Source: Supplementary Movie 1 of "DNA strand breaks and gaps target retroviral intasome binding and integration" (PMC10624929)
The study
The authors use single-molecule FRET to test how purified prototype foamy virus (PFV) intasomes, complexes of viral integrase and viral DNA ends, interact with short target DNAs that are intact or carry defined lesions. There are no cells.

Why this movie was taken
It is the representative recording for fully duplex (G/C) target DNA without a lesion. The 60 bp DNAs carry the FRET acceptor Cy5 and are tethered to a passivated flow-cell surface; the intasomes carry the donor Cy3 on their viral DNA. One TIRF field is split: Cy3 emission left, Cy5 emission right. Cy5 emission under green light can report FRET, but Cy3 light can also bleed into that channel. By the protocol, a red laser (635 nm) first excites Cy5 directly for 20 s to locate the DNAs, then a green laser (532 nm) excites Cy3; 10 s later 5 nM intasomes are infused and recording continues for 2.5 min. Camera frame rate 100 ms; the file may repeat frames, so its playback timing is uncertain. No clock or scale bar.

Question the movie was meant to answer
After infusion, what signals appear in the Cy3 and Cy5 channels, where, for how long, and do they coincide?

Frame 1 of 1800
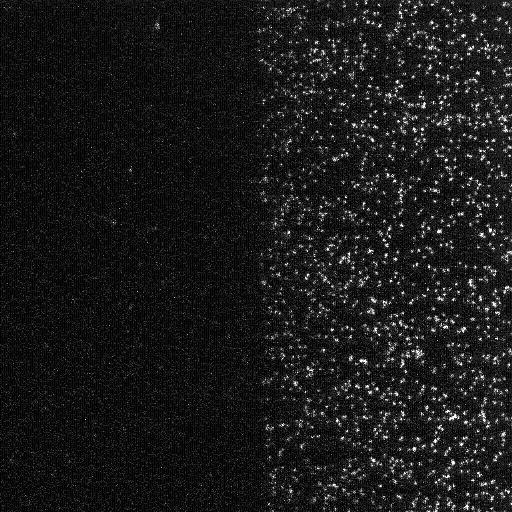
The system is a retroviral integration reaction rebuilt from purified parts. A PFV intasome is an integrase tetramer holding two viral DNA ends; in structural and biochemical work it captures a target DNA, bends it sharply, and joins the viral 3′ ends to the two strands 4 bp apart. Earlier single-molecule work showed that intasomes search along DNA by diffusion and that most encounters end without integration. Here the targets are tethered 60 bp duplexes without a lesion, so the experiment asks how long an intasome stays on intact, stiff DNA. A stably captured intasome should keep its Cy3 at one spot, and if that Cy3 lies within a few nanometres of Cy5, it should pass energy to it. A brief collision may be too short for a 100 ms frame to record.

At this moment the targets are in place and waiting. Hundreds of discrete Cy5 spots mark DNAs scattered over the surface, most probably single molecules, with the brighter clumps likely unresolved neighbours. The Cy3 half is nearly empty, as expected under direct red excitation before infusion. Its few faint specks are probably noise or impurities. The Cy5 light therefore maps target positions and does not yet report FRET or binding.

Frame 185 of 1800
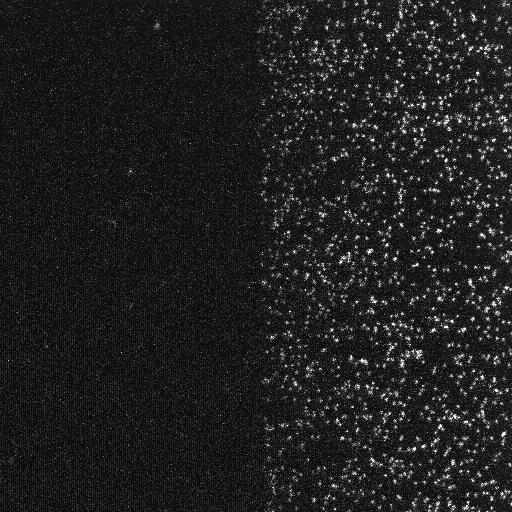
The target DNAs stay tethered and no intasome has reached them yet, so the reaction has not begun. The same constellation of Cy5 spots, including the tight clusters, persists across the surface. This shows that the tethers hold and that most Cy5 dyes survive this stretch of red illumination. Individual spots vary in brightness, but I see no coordinated loss, and flicker of that size could come from dye photophysics or camera noise. It cannot report protein binding, because the Cy5 is still being excited directly.

The Cy3 half remains almost empty. One earlier point needs correcting: several of its faint specks reappear in the same places, so they are not random noise but probably fixed fluorescent impurities on the surface. Because they precede infusion, they should not be counted later as captured intasomes. This stable map is the baseline: later Cy3 signals can be compared with these DNA positions after the two channels are aligned.

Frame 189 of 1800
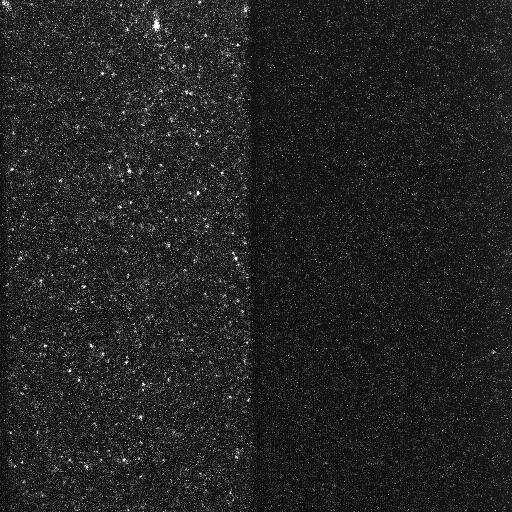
The DNAs have very probably not changed; what changed is which dye is being excited. The Cy5 spots are lost across the whole field within a few frames, after one frame in which they overlap with a rising Cy3-channel signal. That is the switch from red to green light. Bleaching or broken tethers would remove spots one by one, at different times. Green light barely excites Cy5, and with no donor nearby the DNAs are now present but dark.

By the protocol, intasomes arrive about 10 s after the switch, so the dozens of discrete Cy3-channel spots and the diffuse haze are probably surface impurities and background, not captured complexes. The brightest spot, and at least one other, match specks already seen under red light, which supports this. The Cy5 channel has almost no spots, so FRET and bleed-through both start near zero. This is the baseline against which new signals must be judged: a spot already present here is not evidence of binding.

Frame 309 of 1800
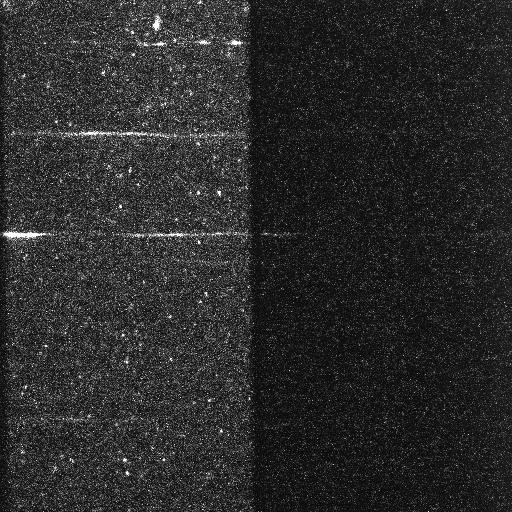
The intasomes have very probably just entered the chamber. The Cy3 haze begins to rise about 11 s after the laser switch, if each frame is 100 ms, and climbs steeply for about 1 s; parallel Cy3 streaks follow within that second and are bright by about 12 s. Haze and streaks were both absent through the preceding baseline, so this fits infusion at 10 s. The haze probably comes from free intasomes near the surface, too small and fast to be resolved. The streaks are probably material carried by the flow during one exposure. Because a single dye smeared this far should be very dim, they are more likely aggregates or other multi-dye particles than lone intasomes.

I see no clear gain in stationary Cy3 spots; several match the baseline, where individual spots already came and went, probably by blinking or bleaching.

The DNAs give no clear FRET spots. The one short streak in the Cy5 channel lines up with the brightest Cy3 streak segment after allowing for the split, so it is best read as Cy3 bleed-through. Intasome delivery is visible here, but stable capture is not.

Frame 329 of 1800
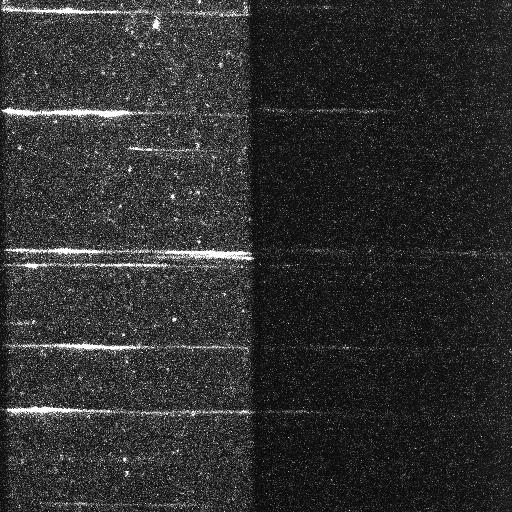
Intasome material keeps flowing over the tethered DNAs, with no sign yet that they hold it. Over about 2 s, if frames are 100 ms, Cy3 streaks come in uneven bursts, becoming most numerous and bright by the end. Each lies along the flow but at a new position, so successive particles are probably crossing much of the field within single exposures. Their brightness still favours multi-dye aggregates over lone intasomes.

The fainter Cy5-channel streaks repeat the brightest Cy3 segments after allowing for the split. Tethered Cy5 could not move with the flow, so this strengthens the bleed-through reading.

Most stationary Cy3 spots recur or flicker without a net gain. At least one appears partway through and is seen again about 1 s later, with no evident Cy5 partner. It could be nonspecific sticking, a blinking impurity, or binding with the dyes too far apart for FRET. Encounters shorter than a frame would probably go undetected.

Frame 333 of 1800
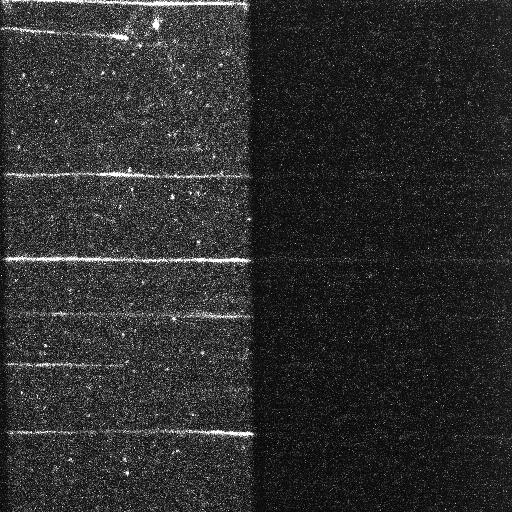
Intasome material is still sweeping over the tethered DNAs without any visible capture. In these four frames, about 0.4 s at 100 ms each, every Cy3 streak is replaced by others along new paths, so the particles cross the field rather than stay on targets.

Some streaks stop partway, one in a brighter tip, which could be mistaken for a particle being caught. However, several streaks begin or end at about the same distance along the flow. Independent captures would not line up like that, so exposure timing or the optics is the likelier cause, and no Cy5 spot appears at the matching position.

The Cy5-channel streaks weaken as the brightest Cy3 segments become less intense, as bleed-through should.

The main stationary Cy3 spots persist, while fainter ones come and go with no clear net gain. The DNAs, dark under green light, show no FRET spots. Brief or distant encounters remain possible, but stable close binding is not seen.

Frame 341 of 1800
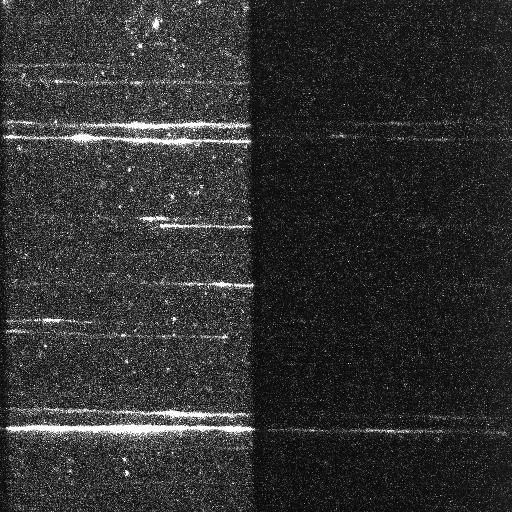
Intasome material is still flowing over the tethered DNAs with no visible capture. Each distinct view shows streaks on new paths, and the latest includes some of the brightest Cy3 streaks so far, probably from large multi-dye aggregates. Brighter swellings along them could mark particles passing closer to the surface, where TIRF excitation is stronger, or moving more slowly.

One earlier argument needs softening: streak ends now fall at several different distances along the flow, so their alignment was not general. Particles caught partway by the exposure, or moving into or out of the thin lit layer, could explain this. The brightest earlier tip left no comparably bright spot, which argues against lasting capture there.

The last two frames carry the same streaks, evidently a repeated image rather than stalled particles.

Cy5-channel streaks again follow the brightest Cy3 segments, as bleed-through would. The DNAs show no stationary FRET spots, and the main fixed Cy3 spots remain without clear gain.

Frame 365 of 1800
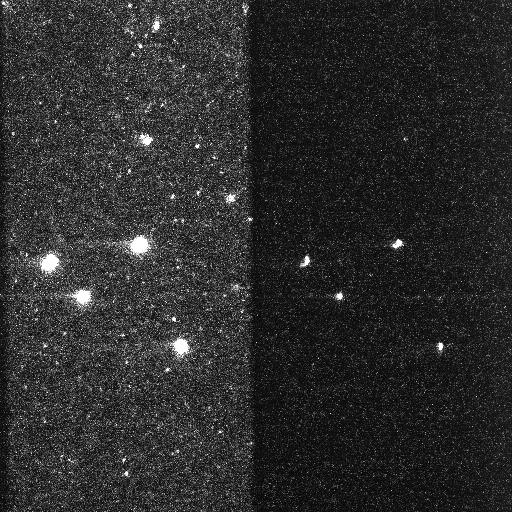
The flow over the tethered DNAs has very probably slowed sharply, as it would when infusion ends. Within about 2.4 s, at 100 ms per frame, the long Cy3 streaks shorten and give way to compact, intensely bright spots. The intasome material now moves little during one exposure, so this is a change in transport, not sudden binding. At least two dim spots brighten by the last view while shifting slightly, as particles would when drifting closer to the surface, where TIRF excitation is strongest. One position stays bright near one place for several views but wobbles and varies in intensity, so lingering or brief sticking is possible there. Such brightness still favours multi-dye aggregates over single intasomes.

The brightest spots have Cy5-channel partners at a nearly constant offset, while dimmer ones have weak or no partners, so Cy3 bleed-through is the simplest reading and coincidence alone does not show FRET. The small fixed Cy3 spots show no clear gain, so stable capture by intact DNA is still not evident.

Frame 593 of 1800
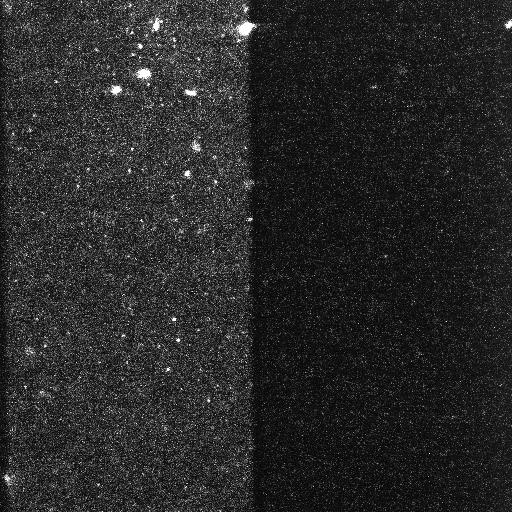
Most intasome material keeps visiting the surface without accumulating, but near the end of this stretch one intact DNA probably captures an intasome. About 20 s in, at 100 ms per frame, a Cy3 spot and a Cy5 spot switch on together within 0.3 s, at matching places in the two channels. The place is that of a DNA mapped earlier under red light. Both stay fixed for the remaining 3 s. The Cy5 is at least as bright as the Cy3, several times more than bleed-through beside other fixed Cy3 spots of that brightness. FRET from an intasome held within a few nanometres of the Cy5 is therefore the best reading; integration is not shown.

The bright particles behave differently. All the brightest ones from the start are gone at the next view, 3.8 s later, and others come and go at new positions, as aggregates drifting through the thin TIRF layer would. Their Cy5-channel spots move and fade with them, which supports bleed-through.

The small fixed Cy3 spots show modest turnover: several persist, one long-lived spot is lost, probably by bleaching or blinking, and another appears intermittently without an evident Cy5 partner. That one could be sticking, blinking, or DNA binding too distant for FRET.

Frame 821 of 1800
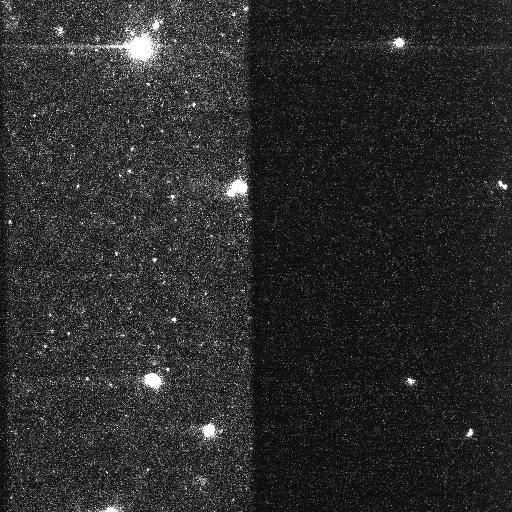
One intact DNA keeps its intasome and then loses it, a second captures one briefly, and separately a very bright mass sticks to the surface. The FRET spot present at the start stays in place with its Cy3 partner until both vanish within 0.3 s of each other, about 16 s after the capture began, at 100 ms per frame. Simultaneous loss fits dissociation, although bleaching or blinking of a single Cy3 would look the same. Meanwhile Cy3 and Cy5 light up together at another mapped DNA for about 4 s, again with Cy5 nearly as bright as Cy3. Bleed-through cannot explain such strong Cy5 from so dim a Cy3 spot, so both are best read as FRET. These captures last seconds, not minutes.

The bright mass arrives about 6 s into this stretch and then holds one place for the remaining 17 s, while other bright particles come and go. Its intensity favours a large multi-dye aggregate, probably adsorbed nonspecifically, though a DNA tether beneath it cannot be excluded. Its straight tail is probably camera smear, not flow. Its Cy5 partner sits at nearly the same offset as those of passing particles, so bleed-through remains sufficient there.

The small Cy3 spots turn over without accumulating.

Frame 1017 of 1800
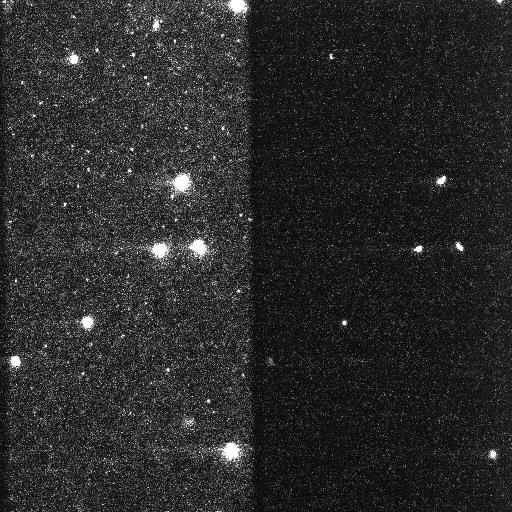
The large stuck mass of intasome material proves reversible, and one more intact DNA gives a short FRET signal. The mass holds one place without visible dimming for nearly 10 s more, at 100 ms per frame, although its saturated core would hide a small loss. It then disappears within about 0.3 s, after about 27 s in all. A mass carrying many dyes should bleach gradually, so it most probably detached. Its Cy5-channel partner disappears with it, as bleed-through predicts. Weak nonspecific adhesion is the likeliest explanation for its stay, and a DNA tether beneath it remains unproven.

About 15 s into this stretch, a dim fixed Cy3 spot appears at a mapped DNA with a Cy5 partner for about 2 s. The Cy5 is roughly half as bright as the Cy3, less than in the earlier captures but clearly above bleed-through. It probably reports an intasome held briefly, with the dyes farther apart.

Other bright aggregates keep arriving and leaving, mostly at new positions, with Cy5-channel partners at nearly the same offset. Several small Cy3 spots persist; one lasts about 16 s and is then lost without a visible Cy5 partner, so it could be an impurity, adsorbed intasome or DNA binding too distant for FRET. Turnover makes accumulation uncertain.

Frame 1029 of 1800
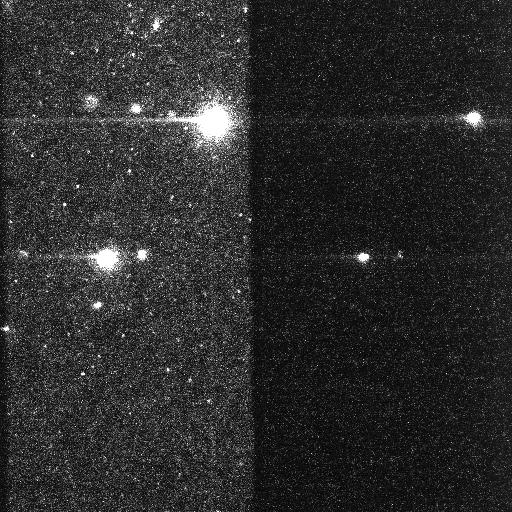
The intasome material is only passing over the intact DNAs here, and this stretch shows how brief most visits are. Most of the bright Cy3 particles present at the start are gone 0.4 s later, at 100 ms per frame. Free particles leaving the thin TIRF layer explain this better than unbinding from targets. One bright particle probably remains through all five views, but it wanders and then dims, so it is lingering near the surface rather than held at one tether. Another probably drifts a short way and brightens greatly by the end, consistent with a multi-dye aggregate approaching the surface, although a new arrival is possible.

The Cy5-channel signal rises with the brightening particle and disappears as the wanderer dims, as bleed-through predicts. A parallel rise alone would not exclude FRET, because an intasome arriving beside a Cy5 also raises both dyes; but these particles move, and tethered Cy5 could not follow them.

Several small Cy3 spots stay exactly in place without visible Cy5 partners, and there is no clear accumulation. No stationary FRET spot reports close capture in these 1.2 s.

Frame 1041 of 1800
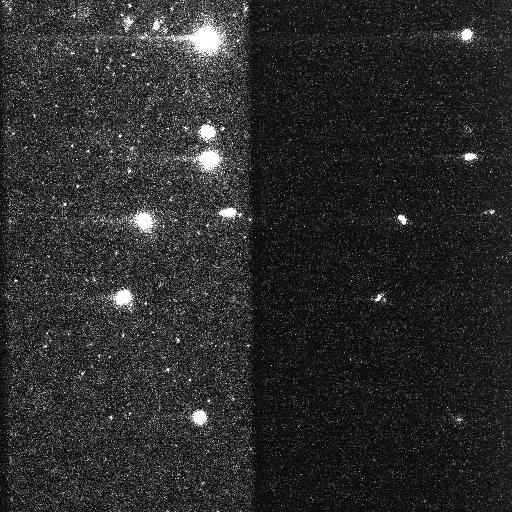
The intasome material is still wandering near the intact DNAs without being held by them. Over 1.2 s, at 100 ms per frame, bright Cy3 particles keep changing place and intensity. One near mid-field probably persists through all five views, brightening early and then shifting back and forth. A tethered complex should stay at its anchor, so slow diffusion close to the surface fits better. Another probably dims and re-brightens as it shifts, and a faint blurred patch gives way within 0.2 s to a compact bright spot, probably a particle approaching the surface.

This softens my "brief visits" reading: some apparent losses and arrivals may be the same aggregates leaving and re-entering the TIRF layer, although crowding makes identities uncertain. The larger number of bright particles in the last view is therefore not evidence of accumulation.

Cy5-channel partners follow the brighter particles and are weak or absent for dimmer ones, consistent with bleed-through. Several small Cy3 spots, and one larger fixed one, stay put without visible Cy5 partners, and no stationary FRET spot appears.

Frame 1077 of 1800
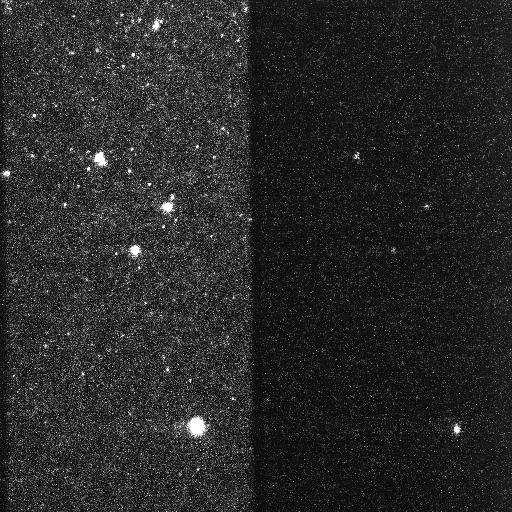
The intact DNAs have been cleared of nearly all bright intasome material and then visited again, so the earlier crowding was passage rather than capture. The many bright Cy3 particles thin out within about 1.2 s, at 100 ms per frame. By 1.8 s almost none remain except near the field edges, and several appear again by 3.6 s. Such swings fit a few aggregates drifting through the thin TIRF layer. One now lies close to where another lay at the start, but that place was empty for several views in between and the position is slightly shifted, so a return or a newcomer is likelier than one held complex.

The lull uncovers the surface: several small Cy3 spots and the larger fixed one remain in place, without visible Cy5 partners or clear accumulation. The Cy5 channel empties almost completely too, apart from a partner to an edge particle, and regains signals only beside bright Cy3 particles. Bleed-through remains sufficient, and no stationary FRET spot is left behind.

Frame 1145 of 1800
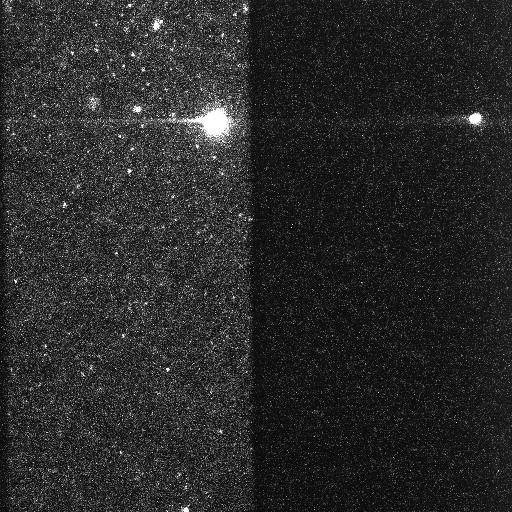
The intact DNAs hold none of the bright intasome material, which keeps drifting through and has largely changed over in 6.8 s, at 100 ms per frame. One bright Cy3 particle probably crosses part of mid-field in one direction for just under 2 s, then turns back, wanders and is lost within about another second. The reversal argues against a steady residual flow. Steps of other particles followed since the infusion show no clear net direction, so diffusion near the surface is sufficient. Its elongated Cy5-channel partner fits motion during the exposure, not a tethered DNA.

The latest view contains one of the brightest particles so far. A dimmer one drifted toward this place over the preceding second, so it is probably one large aggregate nearing the surface, though a new arrival is possible; whether it has stuck cannot yet be told. Its bright Cy5 partner keeps the usual offset, as bleed-through predicts. Several small Cy3 spots stay fixed without accumulating or gaining Cy5 partners, and no stationary FRET spot appears.

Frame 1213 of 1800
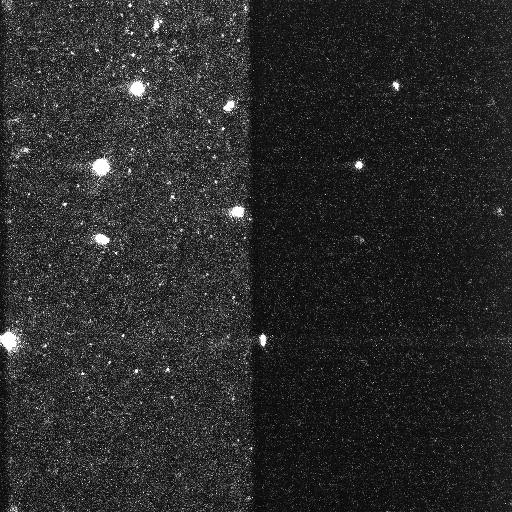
The intact DNAs again fail to hold bright intasome material. The very bright particle whose fate was open is gone by the next view, 1.1 s later at 100 ms per frame, so it had not stuck lastingly and was probably an aggregate passing through the TIRF layer. Another lingers near the lower edge for at least 2.2 s, shifting slightly and dimming before it is lost, which suggests slow movement or weak adhesion at the surface. A mid-field particle probably shifts back and forth, dims, and is then lost from view; the one seen nearby 1.2 s later may be its return or a newcomer. The final crowd, including one particle that brightens almost in place over the last second, is mostly new arrivals rather than accumulated complexes.

Cy5-channel partners strengthen and fade with Cy3, as bleed-through predicts. One small Cy3 spot appears by the second view and then stays fixed for about 6 s without a visible Cy5 partner. It could be an adsorbed intasome, a blinking impurity, or binding too distant for FRET. No stationary FRET spot appears.

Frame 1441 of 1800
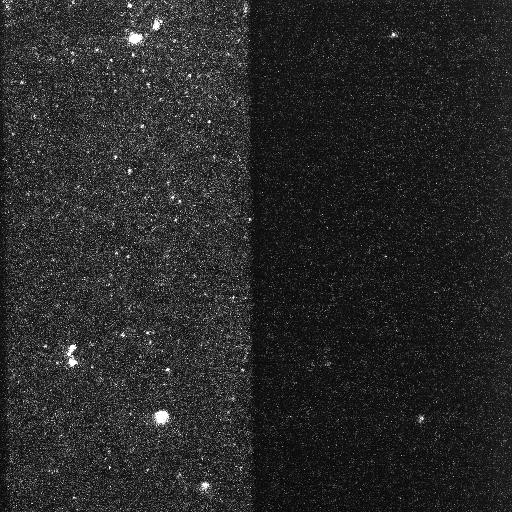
Intasome captures by intact DNAs reappear, while bright material keeps turning over above them. About 13 s into this stretch, at 100 ms per frame, a fixed Cy3 spot switches on at a mapped DNA together with a weaker Cy5 spot, and both are still there at the end, nearly 10 s later. The Cy5 is a little under half as bright as the Cy3, several times the bleed-through beside ordinary fixed Cy3 spots, so it probably reports an intasome held at moderate distance from the Cy5. In the last 0.3 s the DNA that held an intasome for about 16 s early on lights up again in both channels, with strong Cy5. The same target has probably been bound a second time.

The bright particles present at the start are replaced by the next view, 3.8 s later, and the crowd thins and rebuilds over 23 s. One in the lower half lingers for the last 4 s but wanders throughout, so it is drifting near the surface rather than held. The irregular cluster in the last view has no continuous predecessor at its place, so it is a recent arrival, not a stuck one. Cy5-channel partners of these particles weaken as Cy3 dims, as bleed-through predicts.

Most other small Cy3 spots, including the larger fixed one, have no evident Cy5 partner, and turnover leaves accumulation unproven.

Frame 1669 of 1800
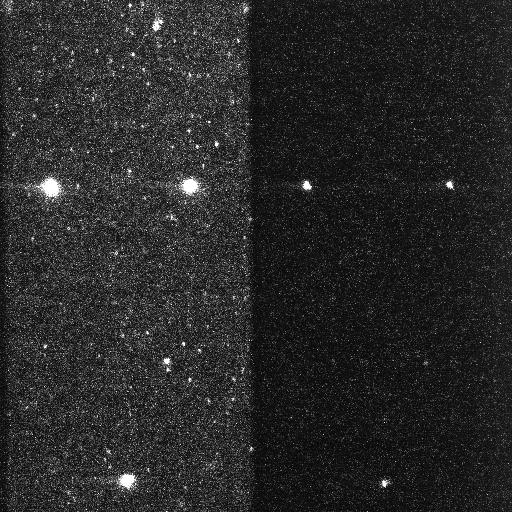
The two intact DNAs holding intasomes lose them, and two further captures come and go, so close binding occurs but does not last. The renewed FRET spot disappears in under 1 s, at 100 ms per frame, after about 1 s in all. The weaker one loses Cy3 and Cy5 together about 3 s into this stretch, after about 13 s in all. About 5 s in, another mapped DNA shows Cy3 with moderate Cy5 for about 4 s. About 16 s in, the repeatedly bound DNA lights up a third time, for about 2 s, with Cy5 again at least as bright as Cy3. Its repeated return suggests that something makes this target favourable, or that one intasome rebinds; the movie cannot say which.

The bright particles are a separate population. Those at the start are gone within 3.8 s, and others reappear over the next 19 s, nearly all at new positions, so they come from solution. Some late arrivals are very bright; further clumping is possible, but a close approach to the surface could also explain it. Their Cy5-channel partners keep nearly the usual offset, as bleed-through predicts.

Most small fixed Cy3 spots, and the larger one, still lack Cy5 partners. One vanishes and returns in place, suggesting a blinking dye. There is no clear accumulation.

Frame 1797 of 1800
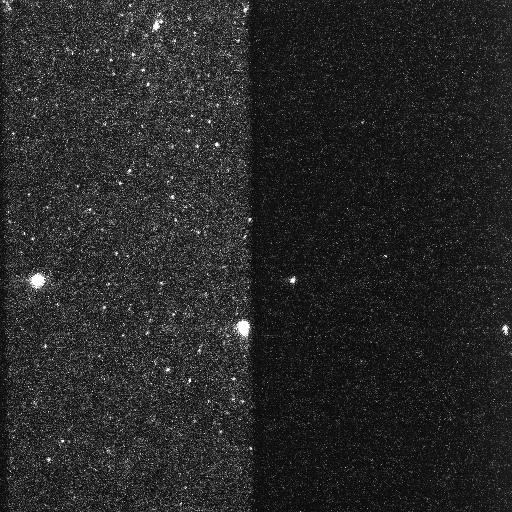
The reaction ends as it ran: intasomes are captured by a few intact DNAs for seconds, while larger material drifts past. About 8 s into this last stretch, at 100 ms per frame, a mapped DNA shows a Cy3 spot with moderate Cy5 for just under 2 s. In the final 1.5 s the repeatedly bound DNA lights up for a fourth time. Its Cy3 appears first, then falls by about half as Cy5 rises. Opposite changes of this kind fit energy transfer and not bleed-through, as if the intasome settled closer to the Cy5. A second faint Cy5 spot, with Cy3, appears in the last view at another DNA that gave FRET earlier; its duration cannot be judged.

The large Cy3 particles are cleared from mid-field within about 4 s, and a few come and go afterwards, with Cy5-channel partners only beside the brightest. Several small Cy3 spots and the larger fixed one outlast the traffic. Another appears intermittently over about 6 s without an evident Cy5 partner, so blinking, adsorption or distant binding remain possible.

About 150 s after infusion, close to the planned 2.5 min, only a handful of the targets have shown FRET. Intact duplex binds intasomes rarely and lets them go, although very brief or distant binding would escape this view.

